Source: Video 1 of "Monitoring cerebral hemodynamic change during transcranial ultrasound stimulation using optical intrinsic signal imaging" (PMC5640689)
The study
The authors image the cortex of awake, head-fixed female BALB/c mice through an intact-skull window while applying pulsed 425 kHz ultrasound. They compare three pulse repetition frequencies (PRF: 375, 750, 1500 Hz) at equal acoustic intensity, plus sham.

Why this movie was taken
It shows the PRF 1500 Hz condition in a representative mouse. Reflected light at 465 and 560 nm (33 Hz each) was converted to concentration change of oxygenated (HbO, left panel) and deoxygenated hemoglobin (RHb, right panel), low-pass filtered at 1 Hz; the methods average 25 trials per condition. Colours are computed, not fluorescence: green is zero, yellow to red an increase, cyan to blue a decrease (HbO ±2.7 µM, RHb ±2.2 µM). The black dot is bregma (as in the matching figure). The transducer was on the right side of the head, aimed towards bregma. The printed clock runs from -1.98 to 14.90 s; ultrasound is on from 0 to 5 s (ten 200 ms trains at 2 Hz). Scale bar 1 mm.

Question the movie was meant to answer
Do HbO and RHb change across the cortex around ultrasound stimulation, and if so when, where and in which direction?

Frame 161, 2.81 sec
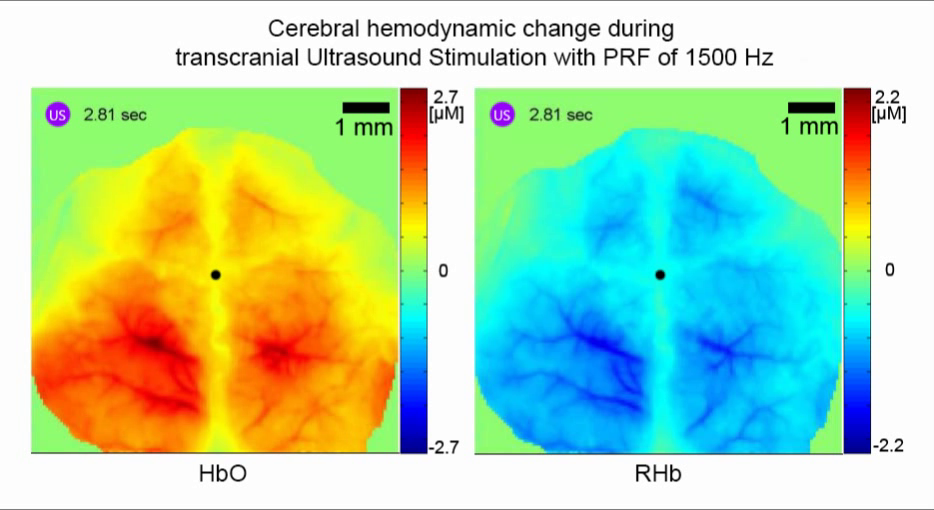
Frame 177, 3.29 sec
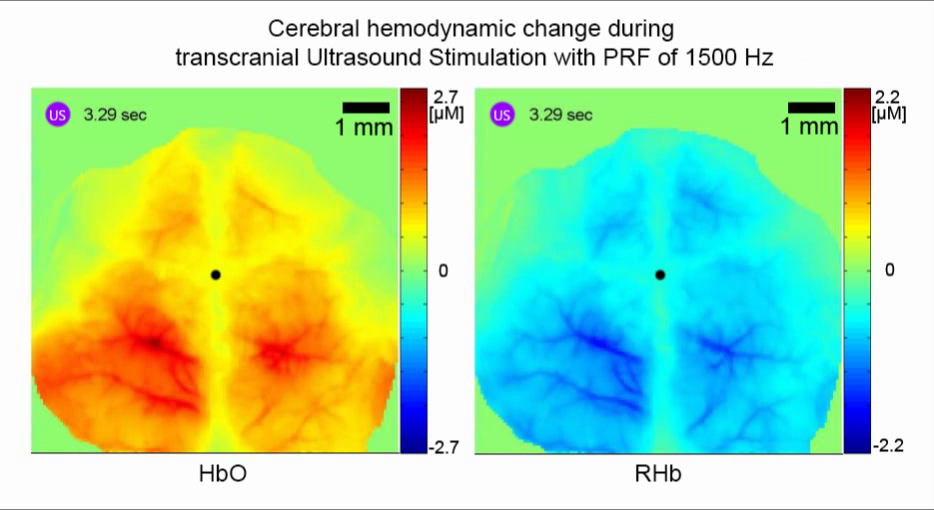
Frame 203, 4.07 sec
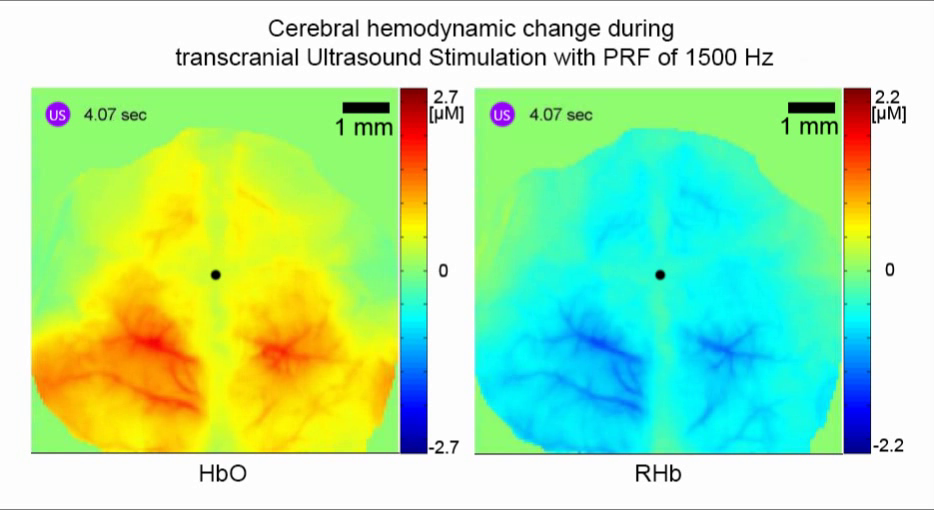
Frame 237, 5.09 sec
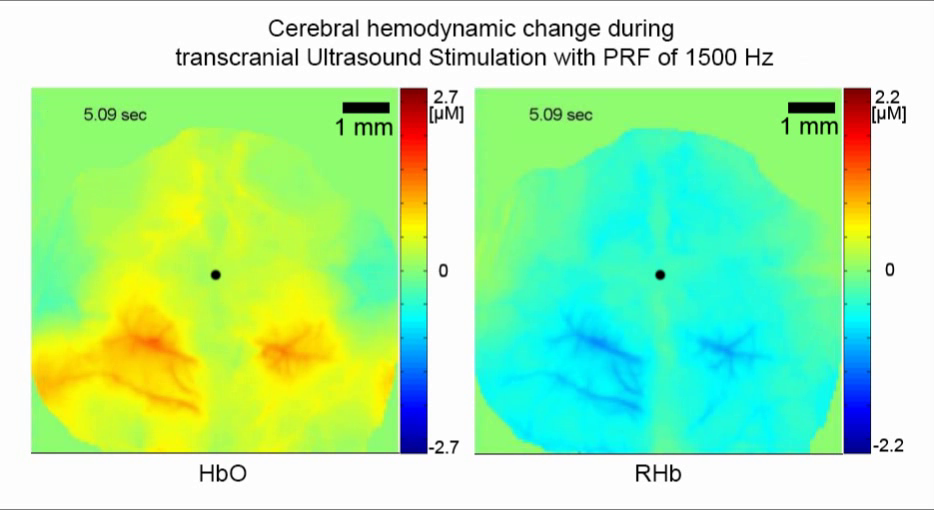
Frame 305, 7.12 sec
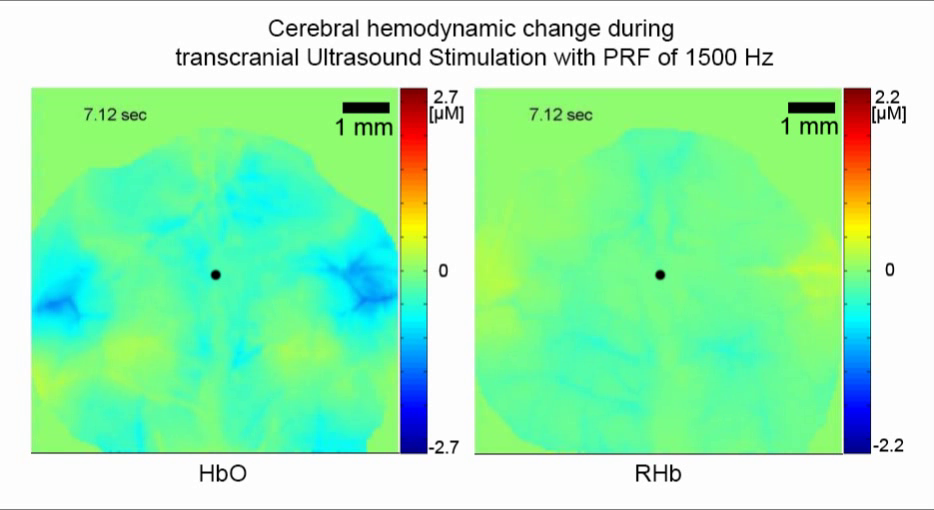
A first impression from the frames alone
Response wanes during the trains but its fall steepens only after they stop. Seen in frames and notes: HbO declines from about 2.2 s despite continuing trains, slows its decline near 5 s, then falls faster from about 5.6 s, roughly 0.9 s after the last train. Inference: there may be two components, a large onset transient and a smaller one maintained by each train. Removing the second would unmask the undershoot. This is evidence that trains keep some influence, but not that it is direct rather than auditory.

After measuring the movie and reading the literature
Cortical blood response falls faster after ultrasound ends
In one awake mouse's averaged movie, the blood-oxygen rise caused by ultrasound starts fading while the pulses continue, eases slightly near their end, then falls faster about one second after they stop; whether the end of the pulses causes this was never tested.

Train dependence was not tested: every condition used ten trains over five seconds, and no other movie exists. What can be checked is the shape of the response, in one mouse's 25-trial average.

Ultrasound raises oxygenated haemoglobin (HbO) and lowers deoxygenated haemoglobin (RHb) across the visible cortex. HbO peaks near 2.0-2.3 s in most regions and wanes while trains continue. In the far-side posterior focus it falls at about 0.5 µM/s, eases to 0.35 at 5-5.6 s, then falls at 0.71 over 6.2-7 s. Slowing followed by steepening appears in 3,779 of 3,834 HbO blocks and 3,760 of 3,834 RHb blocks, though these blocks are not independent. The HbO break lies at 5.80-6.15 s in 7 of 9 regions, slightly later than the reader's 5.6 s; the two lateral patches bend earlier and do not slow at 5-5.6 s. RHb follows later, centred at 6.15-6.35 s. No jump, repeated frame or filter lag explains it.

Some measurements temper this. Slope changes between 8 and 15 s reach about two-thirds of the break in the whole-cortex and left-posterior HbO traces. The far-side focus is not special, since frontal cortex changes as much. So the movie alone is modest evidence; published group means at 1500 and 750 Hz, and blood flow in three other mice, make the shape credible.

The favoured reading, at about 65%, is an adapting onset transient plus a smaller part lasting while trains continue, then lagged loss and undershoot. A component ending at 5 s lowers the 4.5-7.5 s residual in 6 of 6 traces relative to onset-only, and 5 s beats 3 and 7 s in 5 of 6. The exception is HbO in the named far-side focus. The end time is loose, and an onset-locked ringing model fits 2 of 6 traces better overall. Sham and deep anaesthesia are flat, but direct, auditory, tactile and arousal causes cannot be separated.

The source paper plots this shape in Figs 3 and 5 without discussing it. All its figures and supplementary figures were viewed. Onset peaks followed by maintained responses are ordinary, known for whisker stimulation and, in calcium signals, for sound; HbO also wanes during longer ultrasound. What remains new is a count, a timing and an untested reading. The idea that repetition frequency scales onset more than maintenance rests on curves read by eye and stays a low-probability lead.

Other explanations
1. Onset-locked multiphasic or ringing vascular response, independent of stimulus end (23%). For: lower overall residual than the sustained model in 2 of 6 traces, and in the 4.5-7.5 s window slightly lower for whole HbO (0.0133 vs 0.0137); late wiggles exist in this mouse; flow has a small hump near 9.7 s. Against: higher residual in 4 of 6 overall and 5 of 6 in the window, despite more parameters, and fitted periods vary from 3.3 to 8.4 s; the fall begins at about the same time at PRFs with different earlier courses. Untested: other durations.
2. Offset-triggered response (6%). For: timing. Against: no distinct new rise after 5 s; not separable from loss of drive here.
3. Averaging noise or slow vasomotion (4%). For: late slope changes reach about two-thirds of the break in whole and left posterior HbO. Against: similar shoulder in group means and in flow from other mice; sham group mean flat.
4. Display, filter or acousto-optic artefact (2%). Against: zero-phase filter, no jump, no response in two deeply anaesthetised mice; an optical effect of sound should end with the sound.
Direct versus indirect cause is undecided in all of these. Published deafening work makes an auditory share plausible, but it was not tested here.

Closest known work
Nearest: PMC5640689 (opened; source): the same feature is plotted in Figs 3b,c and 5b, undiscussed. What is left as new is only the pixel-level count and timing, and the explicit two-component reading.
PMC4517464 (opened, passages): whisker stimulation; under anaesthesia HbO shows initial peak, plateau, then return after stimulation; awake, a first peak, partial decline, then a second rise until stimulation ends. Same: onset plus stimulus-lasting part. Differs: sensory, local, late part grows when awake.
PMC11349898 (opened, passages): calcium imaging with 40 kHz ultrasound or sound; responses to sound under isoflurane show an onset peak with rapid decay, under ketamine a lower response sustained through 20 s. Same: separable parts. Differs: neuronal signal; that comparison is for sound.
PMC12577710 (opened, passages): 3 MHz ultrasound, 8 or 20 s; HbO decays after 5 s despite continuing ultrasound. Same: waning during stimulation, two durations. Differs: anaesthetised, local, HbR rises.
PMC6423784 (opened, passages): same group, 8 MHz, 5 s; HbO rise, RHb fall, undershoot; no shoulder in passages read.
PMC10690554 (opened, passages): deafening reduces widespread responses to ultrasound; bears on cause only.
PMC4922613 (opened, passages): global component in awake mice tracks pupil, but is not stimulus-locked.
PMC6583966 (abstract only): transient and sustained channels in human fMRI.

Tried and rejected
A generic jet colour inversion gave rings and a 0.1 µM offset; replaced by the movie's bars. Onset-only models fit 4.5-7.5 s worst in 6 of 6 traces against the sustained model ending at 5 s; stimulus end could not be fixed tightly; ringing not excluded. One-hinge fits fail to mark the RHb break (8 of 9 regions land at 4.10-4.25 s). Late-window slope changes were used as an in-movie comparison, but are not a true null because the undershoot is recovering. PCA: PC1 90% of variance and carries the bend, PC2 9%. Among six searches on ultrasound and related haemodynamics, no awake-mouse haemoglobin study varying train number surfaced; the index is open papers only, so absence is weak evidence (29-31 cover all searches).

